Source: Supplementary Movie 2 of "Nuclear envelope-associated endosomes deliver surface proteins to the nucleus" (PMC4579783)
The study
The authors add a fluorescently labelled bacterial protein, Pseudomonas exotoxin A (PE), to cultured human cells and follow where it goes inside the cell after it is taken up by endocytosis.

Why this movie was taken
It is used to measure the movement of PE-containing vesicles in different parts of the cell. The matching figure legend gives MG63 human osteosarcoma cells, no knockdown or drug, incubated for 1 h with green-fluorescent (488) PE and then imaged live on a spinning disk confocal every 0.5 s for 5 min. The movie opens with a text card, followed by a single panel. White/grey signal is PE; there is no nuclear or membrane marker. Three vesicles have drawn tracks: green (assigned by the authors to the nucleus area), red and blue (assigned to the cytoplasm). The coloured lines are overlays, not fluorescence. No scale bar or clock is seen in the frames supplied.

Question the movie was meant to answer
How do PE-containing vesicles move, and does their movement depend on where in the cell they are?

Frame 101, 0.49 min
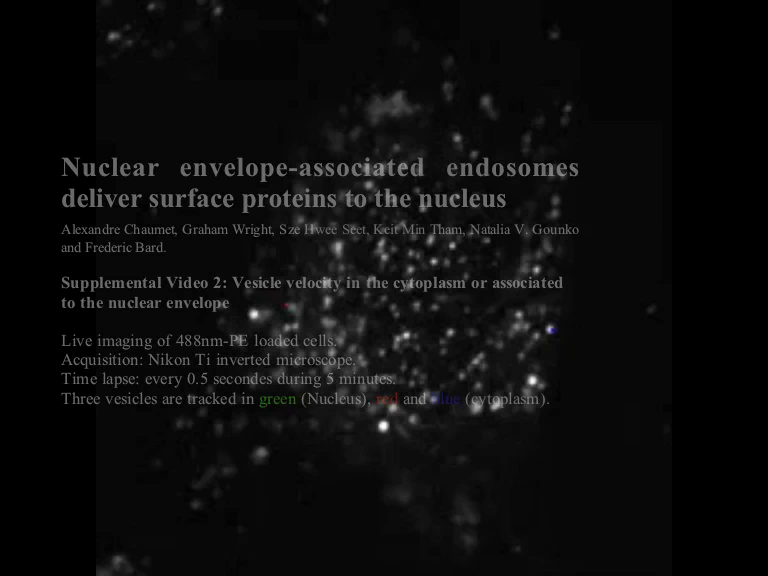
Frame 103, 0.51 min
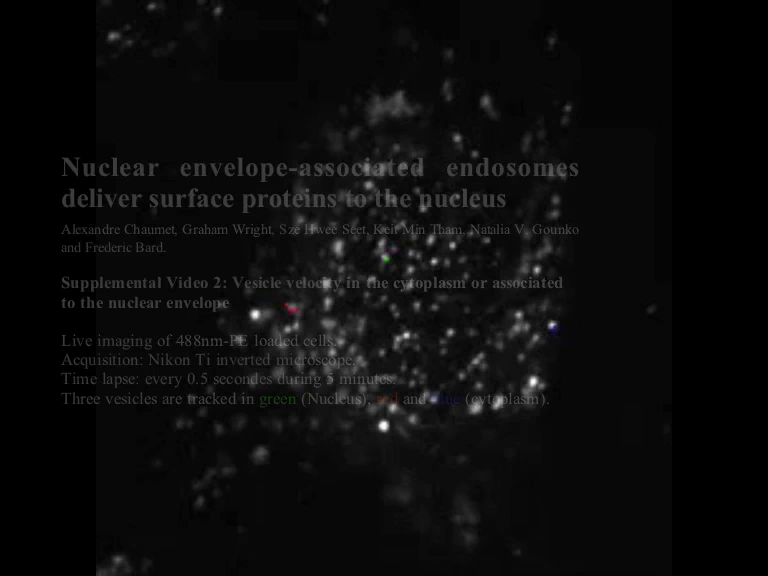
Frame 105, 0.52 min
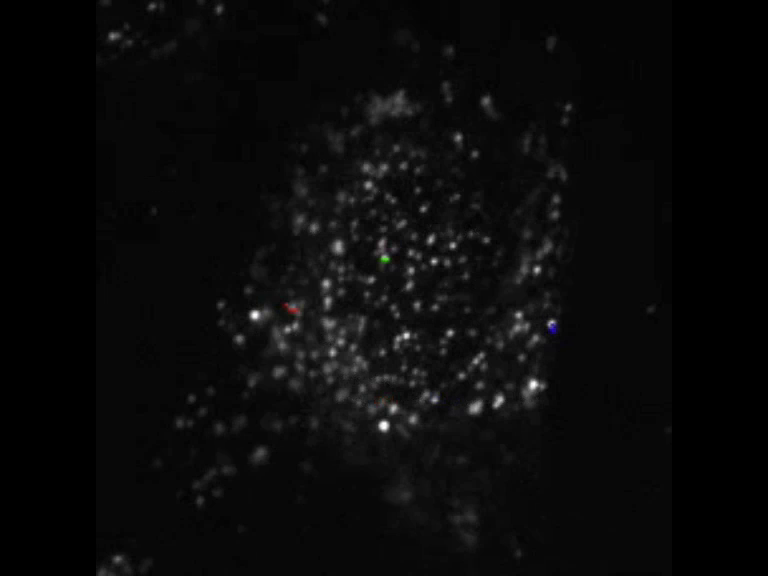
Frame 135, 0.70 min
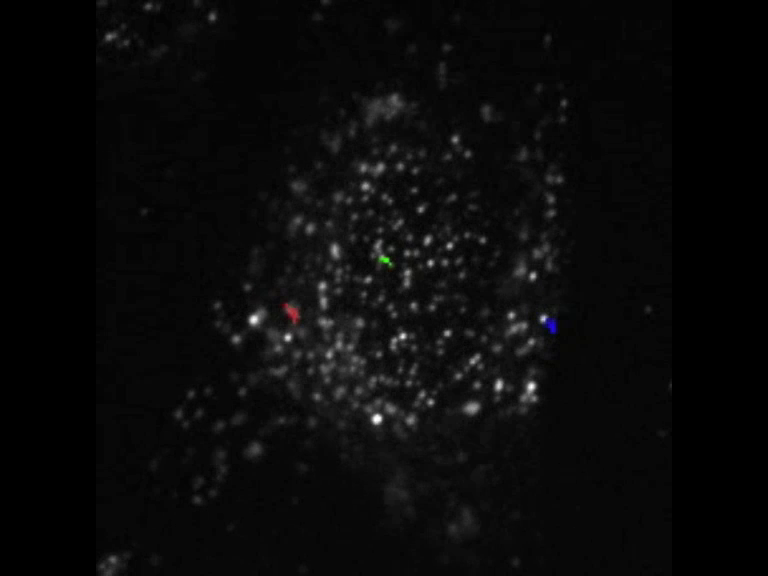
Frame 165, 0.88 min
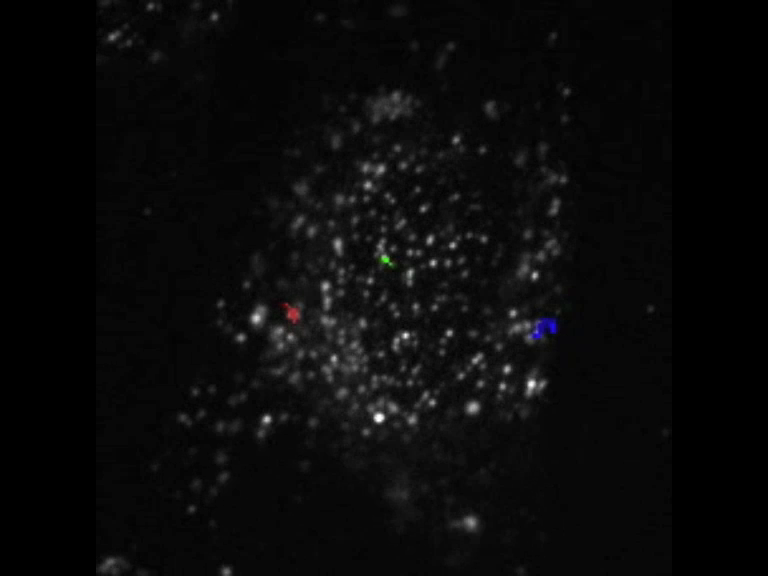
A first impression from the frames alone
A straight diagonal file of PE vesicles persists through the whole movie at the presumed nuclear surface. Seen: a line of small, sharp puncta is present when the cell first appears. It looks longest and most evenly beaded at about 1.9-2.9 min and is still recognisable at the end, while nearby flank vesicles change places. The notes describe transient rows but not this long-lived one. Inference: the vesicles may be held along a linear structure, such as a microtubule, a perinuclear actin cable or a fold in the nuclear envelope. Established knowledge: in other cells SUN2 and nesprin-2G form linear arrays (TAN lines) on the nuclear envelope along actin cables. The same research group links SUN1/SUN2 to nuclear PE accumulation, so retention along such a line is worth testing. No marker here shows the line or the envelope.

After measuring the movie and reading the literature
Vesicle row at nuclear edge fits chance
In one filmed cell a diagonal row of toxin-filled vesicles stays in view for the whole five-minute movie, but shuffling the vesicles usually produced rows at least as strong, and it lies along the edge of the nucleus as the authors first drew it, so no special track or anchoring line is needed to explain it.

Untested first: nothing here marks the envelope, SUN2, actin or microtubules, so cause is open. I ran no location-specific or rim-only shuffle, and no numerical line test in the other movies. Everything concerns 1 row in 1 cell.

The first reader saw a straight diagonal file of PE vesicles at the nuclear surface and proposed retention along a linear structure such as a TAN line.

A row is there. Sharp puncta run for about 85 px and remain recognisable to the end. It is less orderly than it looks: members lie 2.2-3.5 px (RMS) off the best line, and only the upper four or five look tight. Lower down, two spots become one brighter spot by frame 395, which wanders about 40 degrees off the row. That one vesicle gives no sign of a rail.

Its long life needs no special cause. Off-row vesicles in the same area are as static, or slightly more so, so any alignment present at the start will last. Is the alignment itself unusual? I shuffled 171 whole tracks. Shuffled cells gave lines at least as strong as the row in 238, 251 and 188 of 251 trials for 36, 60 and 90 px lines, and in at least 97.5% of 639 strip counts. About 32 of 51 planted lines were detected, so a weak real line could be missed.

Some results go the other way. The cell contains more lines as strong as the row than shuffles do (13 against a median of 5, for example), its best 90 px line, elsewhere, is borderline (p = 0.067), and in one window of a check only 2 of 12 shuffles reached the row. Placement may not be wholly random, though this does not single out the row.

Figure 3a shows this cell with the authors' hand-drawn outline. At T=0 it passes over the row; in the two later outlines the row lies outside. Vesicle patterns persist most inside, less on the row and least beyond it. So 'lower part of the nuclear region' is better read as at or near the margin, an inference.

The paper already reports static, docked, fusing vesicles and shows them on the lamin rim. Nesprin knockdown did not substantially limit PE transfer, with a toxicity caveat. By eye, 0 of 2 other live movies show such a row.

Conclusion: a real but probably ordinary alignment of static vesicles near the nuclear edge, by chance (63%) or following the rim (20%). An anchoring line keeps about 12%.

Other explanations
1) Vesicles held along a microtubule or actin cable (about 6%). For: close-spaced upper beads; excess of lines in the cell (27). Against: row not stronger than shuffles (15, 27); the one mobile member tracked moves about 40 deg off the row (33). Untested: no marker or drug.
2) SUN2/nesprin TAN line (about 1%). For: SUN1/2 knockdown lowers nuclear PE (21, 35). Against: nesprin 1-4 knockdown did not substantially restrict PE transfer, though toxicity prevents excluding nesprins (35); TAN lines are described on dorsal actin cables in migrating fibroblasts (38). Untested here.
3) Fold or groove in the envelope (about 5%). For: endosomes in envelope invaginations are published (36). Against: those are Rab7-positive and PE vesicles here lack Rab7 (35). Untested here.
4) Image artefact: unlikely. Frames differ through the movie (1), drift is under 1 px in y and up to about 4.7 px in x (4), and beads move independently (33).
Other or unknown: about 5%.

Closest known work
Nearest: PMC4579783 (opened, the source): same cell; static, docked, fusing vesicles reported; the row is not mentioned. What is left as new is only the row, which does not exceed shuffles. PMC5362417 (opened at passages): endosomes held in nuclear envelope invaginations; late Rab7+ endosomes in folds, no straight surface row in the passages read. PMC8043254 (opened at passages): TAN lines on dorsal actin cables; no endosomes in the passages read. PMC6721735 (not opened, abstract only): review of the NAE pathway. PMC3105078 (not opened, abstract only): SUN2 linked to Rab5 and endosomes.

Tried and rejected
Gap-limited collinearity count: too strict for gaps of about 20 px and no positive control; one window (frame 165) had a line elsewhere above all 25 shuffles. Single-window line filter with a 5 px hard core: null too permissive of tight pairs and the search box did not always pick the row; one window favoured the row. Both replaced by whole-movie tracks with a 7 px hard core and planted lines (15). Sliding of the lower bead along the row, suggested by the kymograph (27): not upheld, axis 80 deg rather than about 40 (33). Rigid drift or splice: not supported (1, 4). Correction to my first report: the lag called 20 s is about 30 s, and the single-window tests did not all agree.

